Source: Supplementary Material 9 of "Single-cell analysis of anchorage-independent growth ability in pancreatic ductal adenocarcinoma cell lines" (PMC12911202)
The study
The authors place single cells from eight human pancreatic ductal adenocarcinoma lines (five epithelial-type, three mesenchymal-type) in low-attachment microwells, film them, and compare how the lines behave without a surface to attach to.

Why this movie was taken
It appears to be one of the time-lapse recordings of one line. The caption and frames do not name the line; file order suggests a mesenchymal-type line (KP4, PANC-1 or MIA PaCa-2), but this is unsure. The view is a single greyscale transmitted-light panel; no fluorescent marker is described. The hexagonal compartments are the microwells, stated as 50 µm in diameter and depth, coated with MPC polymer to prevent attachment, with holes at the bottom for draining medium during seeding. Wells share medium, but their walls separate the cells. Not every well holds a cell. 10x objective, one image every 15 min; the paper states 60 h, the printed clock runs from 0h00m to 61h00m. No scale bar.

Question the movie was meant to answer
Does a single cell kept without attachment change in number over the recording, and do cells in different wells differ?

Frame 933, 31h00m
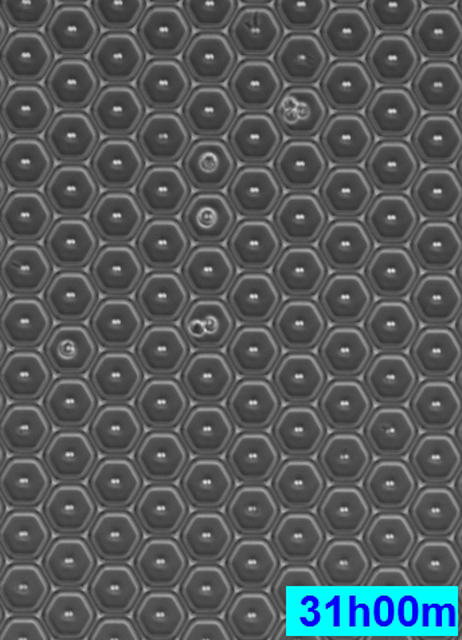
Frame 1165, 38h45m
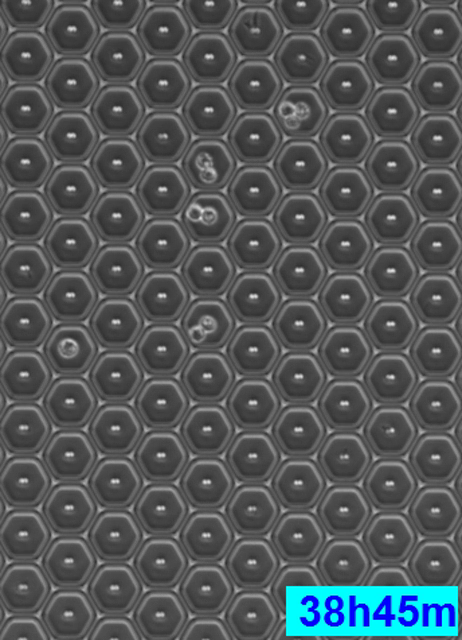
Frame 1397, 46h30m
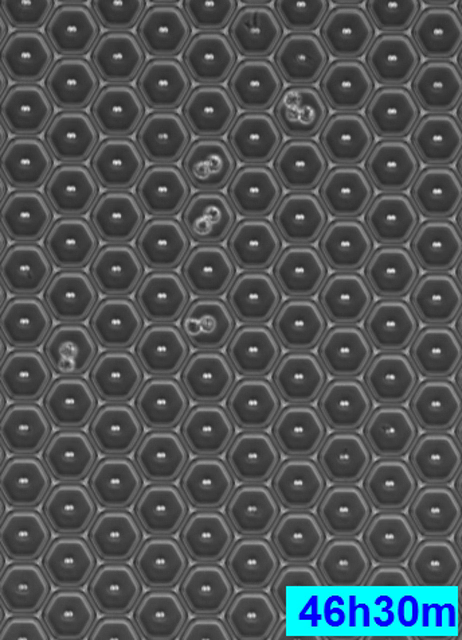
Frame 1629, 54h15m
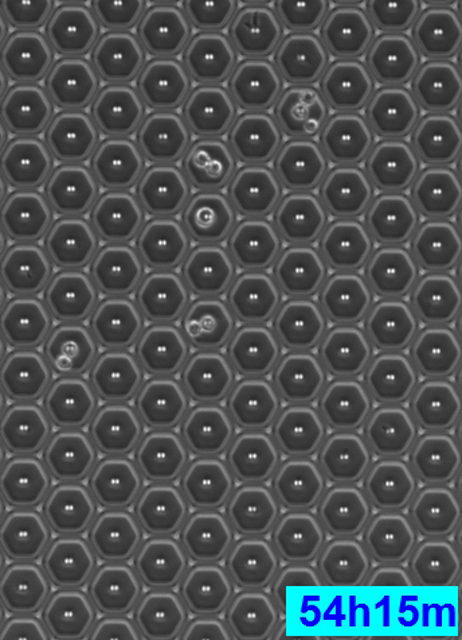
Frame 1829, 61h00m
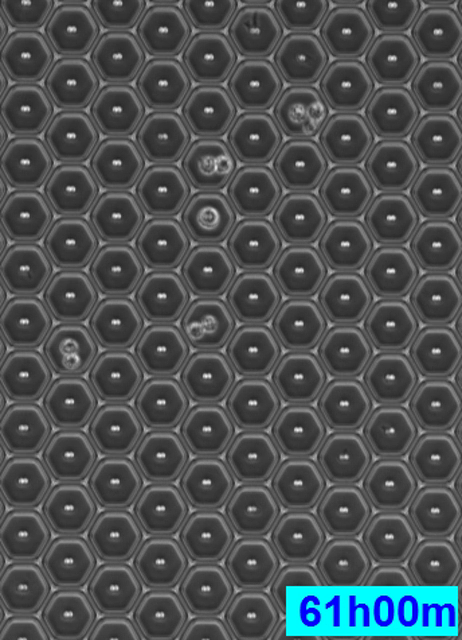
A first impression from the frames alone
Two daughters become one round cell about 13 hours after cleavage. Seen: this founder shows two bodies at 36h30m and still shows two touching bodies at 48h45m. My notes put one neckless elongated outline at 49h30m and a round cell at 49h45m. One body remains at 50h15m, 52h15m, 54h00m, 57h30m and 61h00m. It is about a quarter wider than one daughter, close to the 1.26-fold expected if the volumes add. Established: animal cells usually finish abscission within a few hours, so collapse of an open bridge after 13 hours would be unusually late. Inference: furrow regression after a prolonged abscission stall is likeliest, and fusion of finished sisters is the main rival. The ring inside the merged cell is weak evidence for entosis, because the same founder already showed a ring within its rim before dividing (33h00m), and sharper focus after about 48h exaggerates rings. If it is regression, detachment would produce a binucleate cell in a well whose final count reads as no division.

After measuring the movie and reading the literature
Divided cancer cell becomes one again 13 hours later
In one well, a floating pancreatic cancer cell divided into two touching daughters that stayed distinct for about 13 hours and then became a single round cell within about half an hour, by a mechanism the film cannot settle.

Untested first: nobody can see the bridge or the nuclei in these films, so the mechanism is inference. What is seen is one event in one well.

A cancer cell floating in its own well blebbed and cleaved at about 36h15m. Two bodies are present at 36h30m and still distinct, with a notch, at 49h15m. At 49h30m there is one neckless capsule and at 49h45m one sphere, which stays single to 61h. The walls did not shift.

The first reader's description holds. The merged cell fits a radius of 9.0 px against 7.0 for a daughter, and equals the founder (9.0). That speaks against loss of a daughter. It does not prove exact addition: single fits range from 7 to 10 px, and in a control doublet the daughters sum to 20% more than their founder. The capsule argues against one body hiding above the other. In another film a real loss looks different, with the small body leaving. The inner ring is weak evidence for engulfment, since similar arcs precede the merger.

Regression of an unfinished division is likeliest (about 60%). Detached human fibroblasts can halt at abscission for a day or more, and a few regress late. Thirteen hours is therefore late for attached cells but not for detached ones, which weakens the finding's yardstick. A PANC-1 cell in the same assay cleaved at about 42h45m, was one ovoid by about 46h15m and then rounded. Against regression here, daughter spacing never shrank (14.3 to 15.6 px) before a 30-minute collapse, and a detached body in the top well suggests abscission can finish. Fusion of finished sisters stays open at 20-25%.

The event is uncommon. In the main movie 1 of 4 doublets merged. Across the five movies 2 of 10 doublets I could follow became one cell, and only this one did so late and abruptly. Two M8 wells lost their notch for a time and regained lobes, so their status is unsure. Strips in the other movies were sampled about every 1.6 h, so short mergers could be missed, and three movies were not opened. No rate should be drawn from this.

The paper does not mention decreases in cell number. A reverted well could be entered as a non-divider, but the authors' scoring is unknown. The kind of event is known: cytokinesis failure after detachment. What is left as new is one filmed, abrupt reversal in a carcinoma line that was never re-attached.

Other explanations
Fusion of finished sisters, about 25%. For: abrupt change after long constant spacing; one continuous outline. Against: spontaneous fusion is uncommon (general knowledge); 8 of 10 doublets show no clear merger although they touch. Not separable from regression here; a cytoplasmic exchange test is missing. || Engulfment of one sister (entosis), about 8%. For: concentric arcs inside the merged cell. Against: the capsule at 49h30m shows no second complete rim, and similar arcs are seen in the founder before division and in one daughter at frames 1441-1477, so they are probably optical. No z-stack or membrane label, so not excluded. || Two bodies stacked along the viewing axis, about 3%. Against: capsule intermediate; one body in all distinct frames for 11 h while other doublets rotate in plane. No z-stack exists to test it. || Loss or lysis of one daughter, about 3%. Against: merged radius 9.0 px, not 7.0; no debris; a real loss in M7 (well near 344,346) has the small body leaving to the well corner, frames 1477-1485. || Splice, drift or focus artefact, about 1%. Against: walls registered to 0.05 px and continuous clock.

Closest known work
Nearest: PMC6702736, opened. Detached human fibroblasts cleave but do not abscise, stay bi-lobed 25 h or more, septin holds the bridge over 40 h, and a small number regress to binucleate cells after prolonged suspension, scored mainly after re-adhesion. Same: suspension, long stall, late return to one body. Differs: non-transformed or SV40LT fibroblasts with stained bridges and nuclei; active Ras restored abscission there. Left as new: one directly filmed, abrupt reversal in a pancreatic carcinoma line that was never re-attached. || PMC3741384, opened: suspended GD25 cells become bi- and multilobular with midbodies; about 19% form binucleate cells on re-attachment. || PMC5438690, opened: cytokinesis failure and more binucleate cells in HeLa, HEK293 and TSA/pc spheroids. || PMC5823655 and PMC11090133, abstracts only: midbody markers lost after 3 h in suspended fibroblasts; late cytokinetic regression in human hepatocyte organoids.

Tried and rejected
Background-subtracted segmentation was discarded because masks took in the well wall; circle fits replaced it. M7 well near (344,346), 2 to 1, is loss of one of two seeded bodies. M7 bottom-edge well near (250,610) is two-lobed for about 30 h and then round, but no cleavage into distinct bodies was seen; not counted, possibly a second slow reversal. M8 well near (258,240) shows a doublet at frame 1297, a capsule-like outline around frames 1345-1441 and a notch again later; M8 well near (165,292) compacts to an ovoid outline near frame 1729 and shows lobes again by 1825. Both are ambiguous and show that a brief loss of outline is not proof of merger; neither became a lasting round single cell. M3 well near (72,374) only changes shape. The main movie's top well divides into three and keeps at least three bodies. M6 gave no doublet that could be followed.

